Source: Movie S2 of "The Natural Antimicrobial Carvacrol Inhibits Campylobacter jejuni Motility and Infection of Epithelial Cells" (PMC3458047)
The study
The authors expose the foodborne bacterium C. jejuni, which carries polar flagella, to low concentrations of carvacrol, the main constituent of oregano oil, and test what this does to traits linked to virulence, including motility, flagella, ATP levels and invasion of cultured human epithelial cells.

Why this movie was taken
It is the carvacrol-treated member of a pair; Movie S1 shows the same strain without carvacrol. Wild-type strain 108 was grown in Heart Infusion broth with 0.2 mM carvacrol, a dose chosen as sub-inhibitory for growth. Single panel, unstained live bacteria with no fluorescent marker. The methods describe a phase contrast microscope at 1000x magnification and an Olympus DP25 camera; the text also mentions dark-field microscopy, but the frames have a light background with dark cells. Suspensions were observed for 1 min for scoring, but the movie's frame interval and real duration are not stated. No clock or scale bar is visible in the first and last frames.

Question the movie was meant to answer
How, if at all, do C. jejuni cells move in the presence of 0.2 mM carvacrol?

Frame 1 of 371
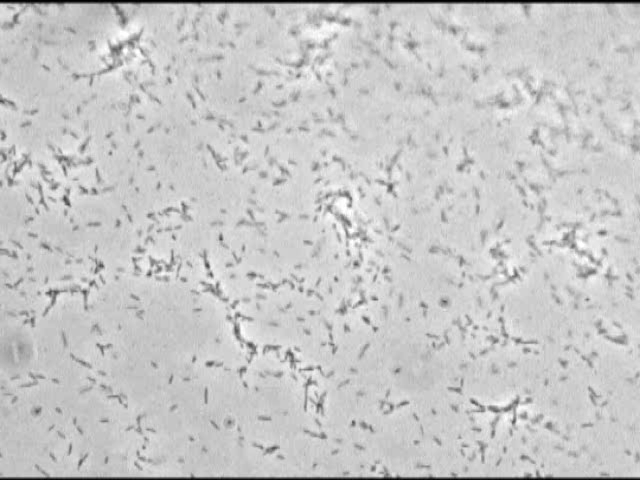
The system is a dense suspension of *Campylobacter jejuni*, a slender, usually curved or spiral rod with a flagellum at one or both poles. In untreated cells, protons flowing inward across the cytoplasmic membrane turn each flagellar motor, and the rotating filament and helical body drive the cell through liquid in short, fast runs and reversals called darting (PMC7332011). That motility helps the bacterium penetrate gut mucus and reach epithelial cells.

Carvacrol is a small hydrophobic phenol that, in other bacteria, inserts into membranes and weakens the proton gradient and ATP supply. Here the dose is meant to spare growth, so the test is whether the cells still swim, and failure could reflect missing flagella or motors that are present but not turning.

At this moment hundreds of short rods are present, some single and many touching in branched clusters and chains. Most remain phase-dark, arguing against widespread lysis, though not proving viability. Blurred cells toward one side probably lie outside the focal plane. In the untreated companion movie nearly all rods are single, so the clustering goes with carvacrol in this pair, although one pair cannot prove the cause. In this species autoagglutination needs flagellar filaments (PMC12445086), so the clumps may mean that filaments remain; settling of cells that no longer swim would also bring them together. One still frame cannot separate swimming from Brownian jitter or drift, so motility remains open.

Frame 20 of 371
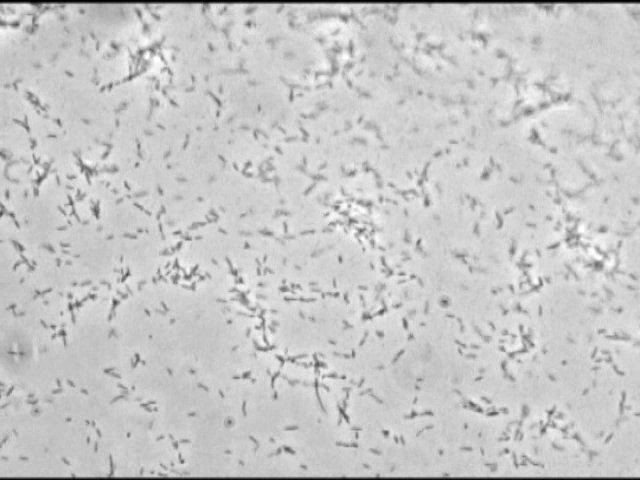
The bacteria are being carried along together rather than swimming. Nearly all singles and clusters shift in the same direction by a similar amount, and most keep their neighbours, which points to flow in the liquid (or stage movement, since the only fixed specks are probably dirt in the optics). The drift is slow, about a seventh of a rod length per frame. Within it, individual rods turn and wobble slightly, as expected from Brownian motion. I can follow no cell clearly cutting across the drift or leaving a cluster in a dart.

Free single rods also stay with the drift, so entanglement in clusters alone does not explain the lack of swimming. Probably the flagella are absent or their motors are not producing useful thrust; the frames cannot distinguish these.

Several groups loosen or change outline, including the branched cluster near the lower edge, so at least some contacts are weak and tight autoagglutination looks less likely there. In the untreated companion movie the field is rearranged from one frame to the next, with no shared drift, so the same strain swims vigorously without carvacrol. That contrast links the immobility here to the treatment, as far as one pair of movies can.

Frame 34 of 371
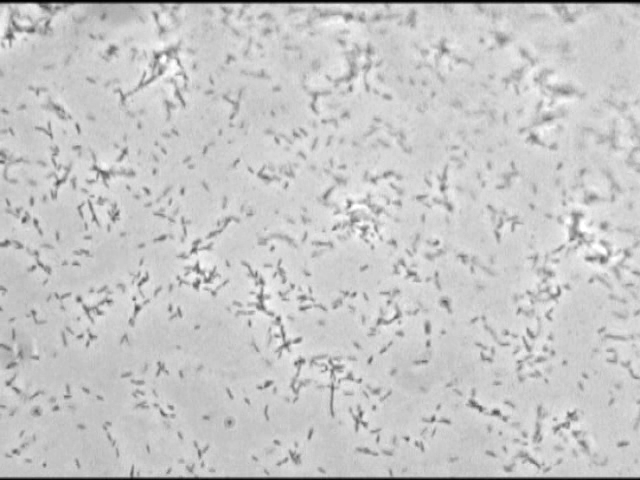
The bacteria are still being carried passively, and the drift is uneven: many groups on the left and in the middle move a similar distance, while the central cluster and a dark pair of clumps near the lower right barely advance. Stage movement would shift everything equally, so this favours flow in the liquid, with the laggards probably lying at a slower depth or touching the glass.

Free single rods turn and bob but travel with their neighbours. I can pick out no darting cell, so there is still no evidence of flagellar thrust, although brief swimming could be missed.

The aggregates behave differently. The star-shaped group and a small Y of rods keep their form as they drift, suggesting adhesion, whereas the central cluster and one to its right loosen into separate rods, so those contacts are weak or were only overlap in depth. Shear and Brownian motion could explain this loosening without active swimming. Whether carvacrol has removed the flagella or only stopped their motors remains unresolved.

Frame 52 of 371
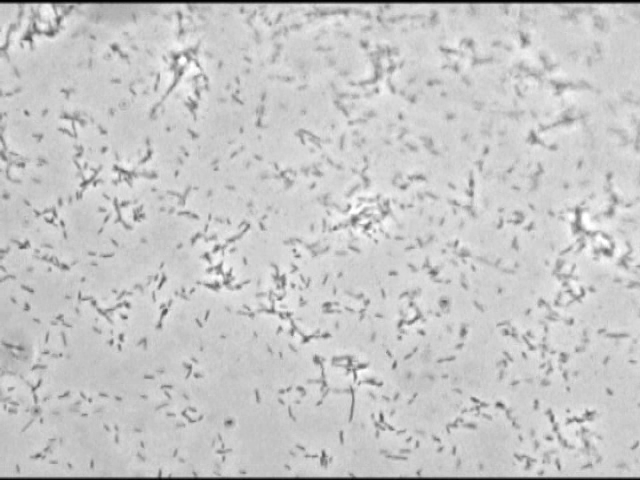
The bacteria are still moving as passive particles in a slow, uneven flow. The star-shaped group and free rods around it travel together, while the central cluster and the dark clump near the right edge again lag. Single cells turn and bob on the way, as Brownian motion predicts for rods this small. I can follow no rod overtaking its neighbours or moving against the drift, so flagellar thrust is still not apparent, though a brief run between frames could be missed.

The aggregates are remodelled without obvious propulsion. The star keeps its arms, suggesting real adhesion, but the long chain below the centre bends and swings to a flatter angle, and the dark pair near the lower right opens into a loose arc. Shear acting on flexible, weak contacts could do this. The small Y I described as keeping its form now appears as a line; it has either tipped out of plane or rearranged, so its adhesion is less certain.

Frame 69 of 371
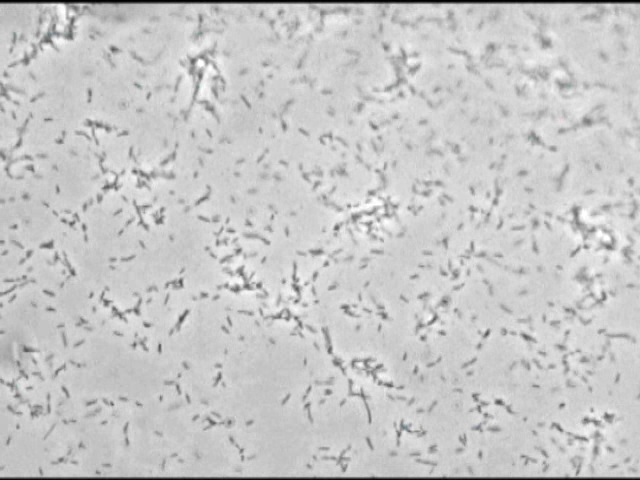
The bacteria are still mostly carried passively, and the flow now brings separate aggregates together. The chain below the centre bends at its far end, swings downward and meets the bracket-shaped group beneath it, so the two look nearly continuous. The swing is gradual and happens while both are drifting, so uneven flow and rotation probably explain it. Whether the groups adhere, or only overlap in depth, is not yet clear.

The long arm of the upper-left aggregate also turns gradually toward vertical, while the star keeps most of its form. The three-armed group to the star's right collapses into a line, by folding or by tipping. Contacts therefore seem flexible, and such groups can rearrange without swimming.

Free rods near the star keep roughly their spacing as they wobble. One single rod below the dark clump near the right edge behaves differently: it slides along its own long axis, across the drift, while a longer rod beside it stays almost still, and then it stops. Brownian motion would not carry a cell so steadily, so this is probably a slow, short run driven by a flagellum, and useful thrust may persist in a rare cell.

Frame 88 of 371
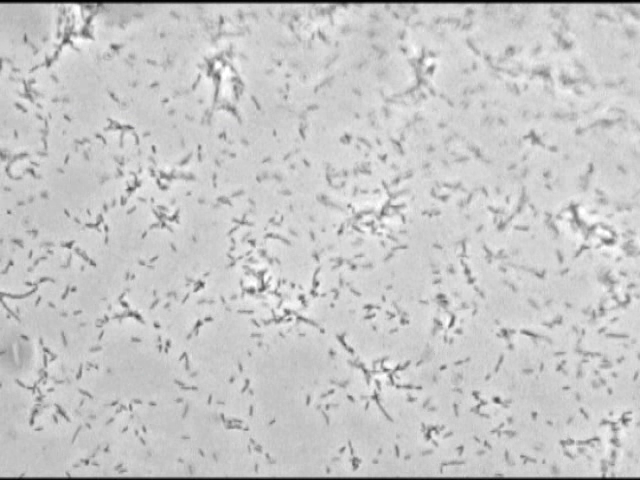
Most of the bacteria remain passive, and a free rod makes the case clearly. A single cell above the star-shaped group tips gradually from upright to oblique, yet advances about as far as the star itself. Brownian rotation within a shared flow explains this; a working flagellum should have carried the rod out of step. The dark clump toward the right edge hardly moves and the central cluster again lags, so the flow is still uneven.

The chain and bracket-shaped group that met below the centre now travel together as one branched aggregate, which favours real contact over overlap in depth. The chain's upper segment remains offset from it, with a gap, so not every junction holds. Just below the star, a forked pair of rods and a small clump also close up into a compact knot. Probably drift brings cells together and sticky surfaces sometimes hold them, without propulsion. Whether flagella contribute to that stickiness, or are present on most cells, cannot be seen here.

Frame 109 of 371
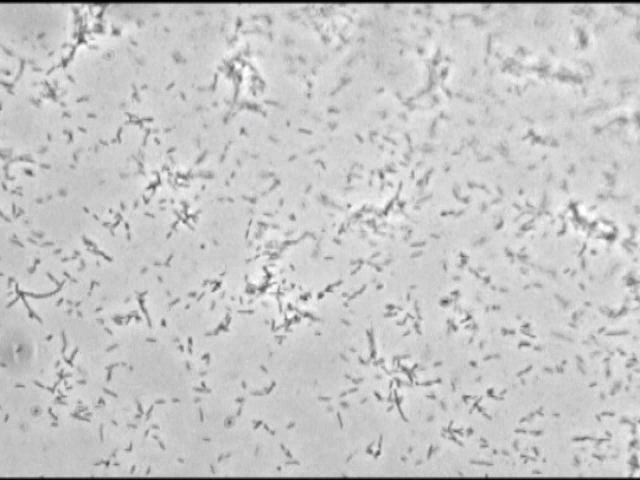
Most of the suspension is still moving as passive particles, but one cell is not. A single rod to the star's left runs along its own axis, roughly at right angles to the drift, and covers about two rod lengths while a neighbour it had nearly touched simply drifts. This is probably slow flagellar swimming, and it shows that carvacrol has not stopped every motor.

The long curved structure at the left edge drifts further into view with its broad arc and forked end intact, several times the length of a typical rod. It may be a filament whose division has been delayed or cells joined end to end; I cannot see septa, and its origin cannot be assigned to carvacrol.

Contacts continue to act as loose hinges. The chain's upper segment below the centre swings from oblique to nearly upright while travelling with the branched aggregate, so a weak link may persist despite the gap I noted. Left of centre, a pronged group opens into a small clump and a separate upright arm. These turns are gradual, fitting shear and Brownian rotation. The star and nearby free rods advance together, while the dark clump toward the right edge barely moves.

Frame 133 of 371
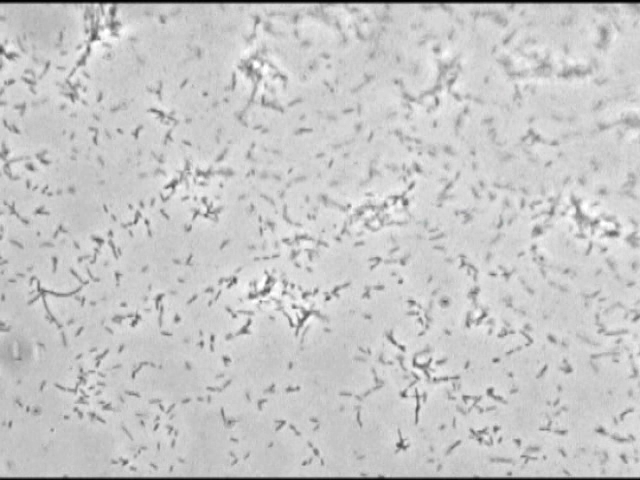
The bacteria are still mostly carried passively, and the flow keeps sorting them by how freely they can move. The long curved structure, the star and nearby free rods advance by about the same amount, while the dark clump toward the right edge hardly moves and the central cluster lags, probably because it lies in slower liquid or touches the glass. I find no clear further run like the two isolated ones before, so swimming is at most rare.

The long structure keeps its smooth arc while its lower arm changes angle. The arc therefore behaves as one stiff filament or firmly joined cells, and the arm as a looser contact.

Other contacts give way gradually. A compact bundle to the star's lower left opens into several rods that still drift together, and the chain's upper segment below the centre swings past upright to the opposite slant. Even the star looks flatter, with its arms rearranged; it may be tipping, but its adhesion is less certain than I suggested. Shear and Brownian rotation remain sufficient explanations for these changes, and cannot reveal whether flagella are missing or merely idle in the cells that drift.

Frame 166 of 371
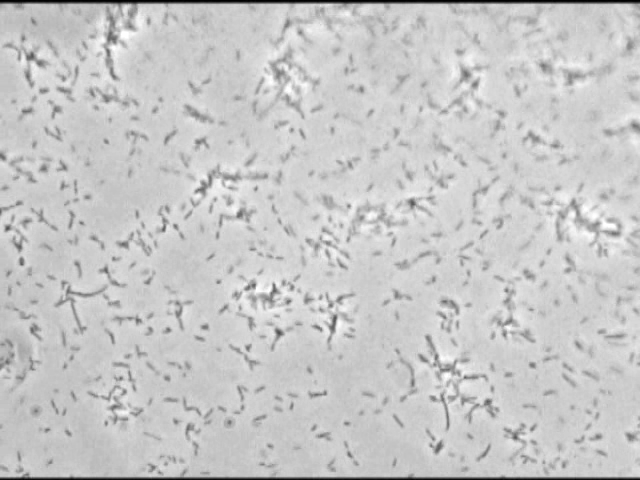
One cell now swims against the flow. A single rod just above the upper slow cluster moves diagonally upstream for several rod lengths while its neighbours drift downstream, then comes to rest beside other rods. Neither drag nor a slow layer can carry a cell backwards, so this is probably flagellar thrust, weak but directed. It remains an exception: almost every other single rod turns but stays in step with its neighbours.

The slow cluster just below the centre is being pulled apart by the flow. Its left part stays almost in place, while its right branched part moves on with the free rods and a gap opens between them. The slow cluster above it begins to part the same way. The separation is gradual and follows the general drift, so uneven drag explains it without propulsion. The lagging parts probably touch the glass or lie in slower liquid, like the nearly unmoving dark clump toward the right edge.

The star flattens, yet its core and one straight arm hold together. The long structure keeps its smooth arc while its lower arm straightens, supporting one stiff filament or firmly joined cells. In the branched aggregate below the centre, the upper segment has closed much of its gap.

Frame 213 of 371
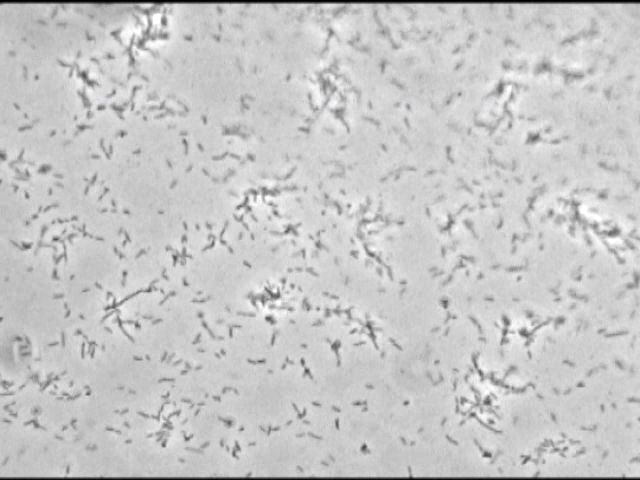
The flow still sorts the bacteria by drag and depth, and that alone can both join and split groups. Early on, the whole suspension slips briefly sideways, free cells and the star about twice as far as the dark clump at the right edge, which again fits a pulse of flow rather than stage movement. In mid-field, one part of a loose cluster lags while its right-hand branched part moves ahead; a small group from behind then catches up with the laggard and lines up beneath it as one column. In the slow cluster below it, the left part still holds its place as the right part moves on, with a loose string of rods between them. Blurred cells near the upper right also barely move, so immobility probably marks contact with a surface or slower liquid at another depth.

The large branched aggregate swings its long tail inward and compacts. The long structure's smooth arc now looks almost straight, so my claim that it is stiff is less certain: it may have rolled, if curved in three dimensions, or bent.

Near the upper left, a rod slips away from a clump and settles alongside a longer rod, opposite to the sideways slip of its neighbours; this may be another weak run. Nearly all other free rods keep pace with the drift.

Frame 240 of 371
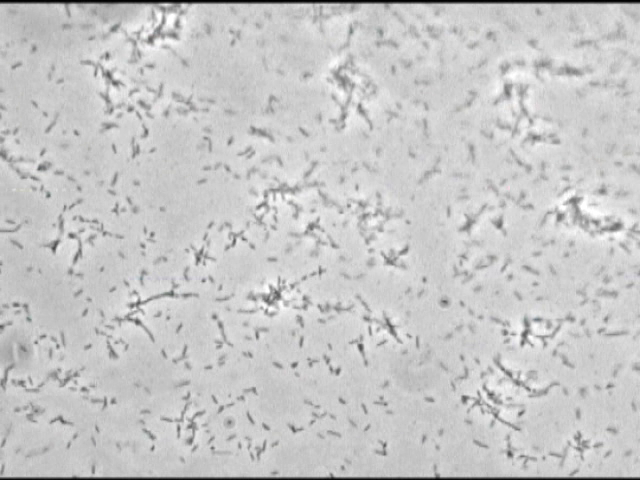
The bacteria are still mostly carried passively, and the flow is now undoing contacts it made earlier. The mid-field column splits: its upper, lagging part barely advances, while the lower part drifts on and folds into a small star of rods. That alignment was therefore probably weak contact or overlap in depth. The large branched aggregate opens too, its upper arm moving further than its lower part. Near the upper right, meanwhile, a branched group drifts up to a nearly stationary clump, so the two now appear continuous.

The long structure regains its arc as its far end swings from oblique to nearly flat. A joint there, or rods trailing from its tip, fits a chain of joined cells better than the single stiff filament I favoured. Beside the slow central cluster, small rods string out in a line that tilts away from it, as shear would arrange loosely linked cells.

One single rod right of centre pulls away from a small group and travels obliquely upstream for about three rod lengths with its long axis along its path, while its former neighbours drift downstream. This is another slow, directed run, probably flagellar. The other free rods turn but keep pace with their neighbours, so swimming is present but rare.

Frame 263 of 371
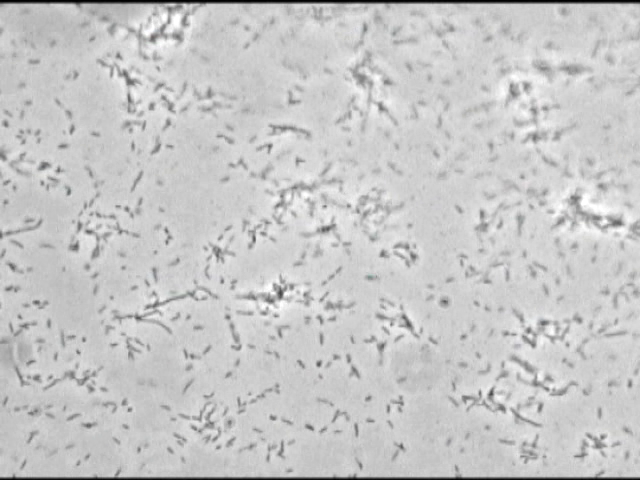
Nearly all the bacteria remain passive, and the flow makes and breaks contacts around the slow central cluster. The string of rods trailing from it parts, and its outer segment moves on with the free cells. On the upstream side, rods drifting faster than the cluster catch up and line up against it as a flat arm. Differences in drag explain both the loss and the capture without any swimming.

Above it, a short dark bundle and a neighbouring rod close their gap and form one longer, slightly bent chain. The approach is gradual while both drift, so it does not suggest a swimming cell, though whether they adhere or only overlap in depth is unclear. The small star that formed from the split column loosens into an open arc of rods, another sign of weak contacts.

The long structure's far end folds into a small hook while its middle stays fairly straight, which supports a jointed chain of cells. Free rods turn but keep step with their neighbours. I find no clear run against or across the drift in this stretch, which underlines how rare the earlier ones were.

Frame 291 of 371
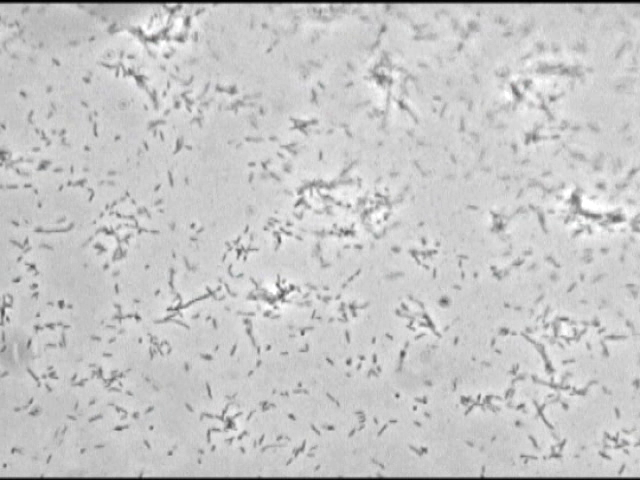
The bacteria are still carried passively, and uneven drag now breaks even the long structure. Its rearmost piece stays almost in place while the main bar, a smooth curved tail and the hooked far end drift on, until a gap opens behind them. This further supports a jointed chain or weakly attached pieces, although the rear piece may only have overlapped it at another depth. A second elongated form, which had entered from the left edge, moves further into the field with its shape largely intact. It may be a filament or cells joined end to end, as either could follow delayed separation after division.

Elsewhere, contacts fold. The slightly bent chain above the central cluster gathers gradually into a compact, four-armed bundle that stays together as it drifts, favouring real contact. The arm captured by the central cluster shortens against its dark core, and a loose patch near the bottom closes into a knot.

Free rods tilt but move with their neighbours, and I find no clear run across or against the drift here.

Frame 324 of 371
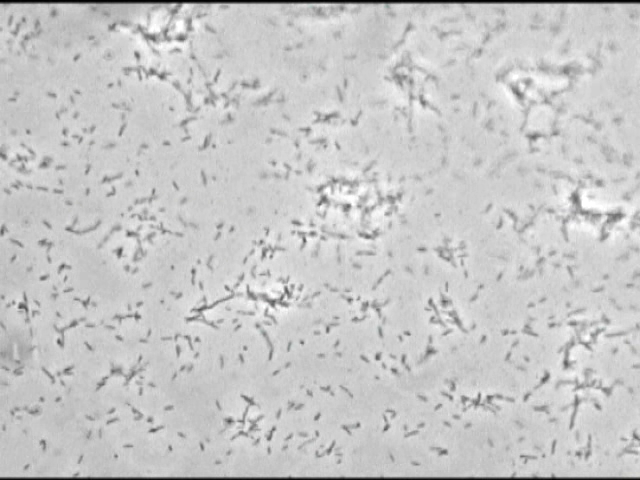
The bacteria are still mostly carried passively, and uneven drag now gathers aggregates rather than tearing them. The hooked bar, trailing pieces behind it, drifts with the free rods until its leading end almost reaches the slow cluster ahead, which has barely advanced. Likewise, two neighbouring mid-field groups close their gap because the rear one moves further, and they now form one ragged mesh with open spaces. Both approaches are gradual, so faster groups catching slower ones explains them without swimming. Whether they adhere or only overlap in depth is not yet clear.

The second elongated form keeps pace with free cells but changes from a nearly straight bar with a raised tip to a shallow bend. A flexible chain or a rolling curved filament would both do this. In the branched aggregates at the lower right, two oblique arms swing toward vertical, again as if on loose hinges.

Almost all single rods tilt without outrunning their neighbours. Beneath the dark clump toward the right edge, one upright rod begins to shift back and forth along its own axis, across the drift; the steps are small, so propulsion there is only a suspicion yet.

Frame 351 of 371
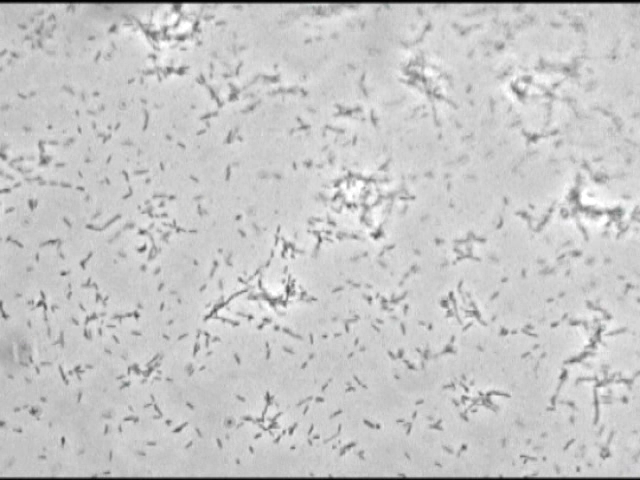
A single rod beneath the dark clump toward the right edge now clearly swims. It advances along its own axis by about one rod length, stops, reverses without turning round, runs back for about four rod lengths across the drift, and ends against the branched aggregate at the lower right. Runs with reversals are typical of *C. jejuni*, whose two polar flagella swap roles (PMC7332011), so this cell probably still has working flagella, although it is slow. Near mid-field another rod leaves a small bundle and moves upstream. Most free rods still share the drift, so absent or idle flagella remain likely in the majority.

The flow meanwhile links aggregates into a loose network. The hooked bar meets the slow cluster it was approaching, and the two then advance together by less than nearby free rods, which favours real contact. The cluster opens into a cup. A beaded line of single rods forms between the bar's leading end and a small bundle above; whether those rods touch is uncertain.

At the lower right, trailing rods catch up with the slower branched aggregate and line up beneath it as a long tail, while the neighbouring T-shaped group keeps its form. Contacts also fail: near the upper left, a branched string parts into two groups. Uneven drag on weakly sticky cells probably explains both outcomes.

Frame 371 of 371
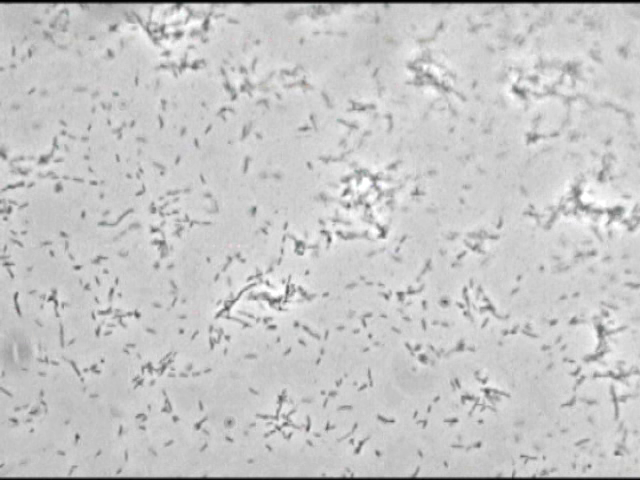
Most of the bacteria remain passive to the end, and the flow undoes some of its newest links. The tail of rods beneath the lower-right branched aggregate first separates from it, then breaks into individual rods that stay close together. I described that tail as lining up by catching up with the aggregate; it now looks like brief alignment or very weak contact. The neighbouring T-shaped group also fails: its upright stem parts from the crossbar and a gap opens, so even that junction was loose.

Beneath the slow central cluster, a row of rods closes up against its dark knot as the small bundle behind approaches, again fitting uneven drag. The bar and its cup still travel together, supporting real adhesion.

Free rods turn but stay with the local drift. Across the movie, 0.2 mM carvacrol is therefore accompanied by an almost complete loss of directed swimming, broken only by a handful of slow runs across or against the flow. Those runs imply that at least a few cells keep flagella that turn. Against the untreated companion movie, where most rods change position within a frame, the loss is striking. Telling missing flagella from stalled motors in the majority still needs flagellar imaging or protein assays.

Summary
*Campylobacter jejuni* normally swims when protons crossing its membrane turn motors at the cell poles, so that rotating flagella and a helical body drive it in fast darts. In other bacteria, carvacrol disturbs membranes and the proton gradient, which could stall such motors. Here almost all cells behave as passive particles. Free rods turn and wobble but keep pace with a shared drift, which slows from about 0.15 to 0.08 rod lengths per frame, while some clumps lag, pointing to uneven flow in the liquid.

A handful of cells are exceptions. Single rods slide along their own axis across or against the drift for two or more rod lengths, as at frames 45–59, 82–96, 132–148 and 216–230. At frames 324–350 one rod reverses and runs back. These are probably slow swimmers.

The flow remodels aggregates. Around frames 69–88 a chain and a neighbouring group join below the centre; by frame 166 the slow cluster below the centre is splitting, and by frame 240 a recently aligned column has come apart. A long hooked structure sheds its rear piece by frame 291, meets a slow cluster by frame 351 and still travels with it at frame 371. Drag, Brownian rotation and contacts of varying strength explain these changes without swimming. Real durations are unknown because the frame interval is not stated.

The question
In 0.2 mM carvacrol, nearly all cells drift and tumble passively; directed swimming is rare and slow. In the untreated Movie S1, about 69% of rods lie more than half a rod length from any rod position in the previous frame, and the cells share no drift; here the figure is about 2.5%. The comparison assumes similar frame intervals. The contrast ties the loss to carvacrol as far as one pair can, and it agrees with reduced soft-agar motility of other *C. jejuni* strains at sub-inhibitory carvacrol (PMC5403884).

The movie does not show why swimming is lost. The rare runs imply that at least a few cells keep flagella that turn. In the rest, missing flagella, paralysed motors, low energy or dead cells could look alike, and phase-dark rods do not prove viability.

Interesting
1. The rare swimmers. They could be cells that escaped the drug, kept older flagella, or regained power. Confidence that they propel themselves is good for the upstream and reversing cells (frames 132–148 and 324–350), lower for the others. Labelled flagella imaged during swimming, over a range of doses, would show whether swimmers differ in flagella or in motor speed.

2. Cells clump here but are nearly all single in Movie S1. Objects at least five times the typical size hold about 10% of the dark area here and 1% there. Because autoagglutination in this species needs flagellar filaments (PMC12445086), filaments may persist on cells that no longer swim; altered surfaces or settling could also explain it. I am confident of the difference in this pair, not its cause. Autoagglutination assays with wild-type, filament-less and paralysed mutants, with and without carvacrol, would separate these.

3. Elongated structures enter by about frame 88 and frame 240. They could be filaments or unseparated daughter cells, suggesting delayed division, or simply rods stuck end to end. The bending and loss of a rear piece favour a chain for the first, but confidence is low. Membrane and DNA stains, with length counts in treated and untreated cultures, would test this.

4. The dark clump toward the right edge moves only about a tenth as far as the free cells from frame 69 to frame 371. It may be attached to glass, an early step toward biofilm, or lie in slow liquid. Confidence in attachment is moderate; focal sectioning and controlled-flow washing would test it.

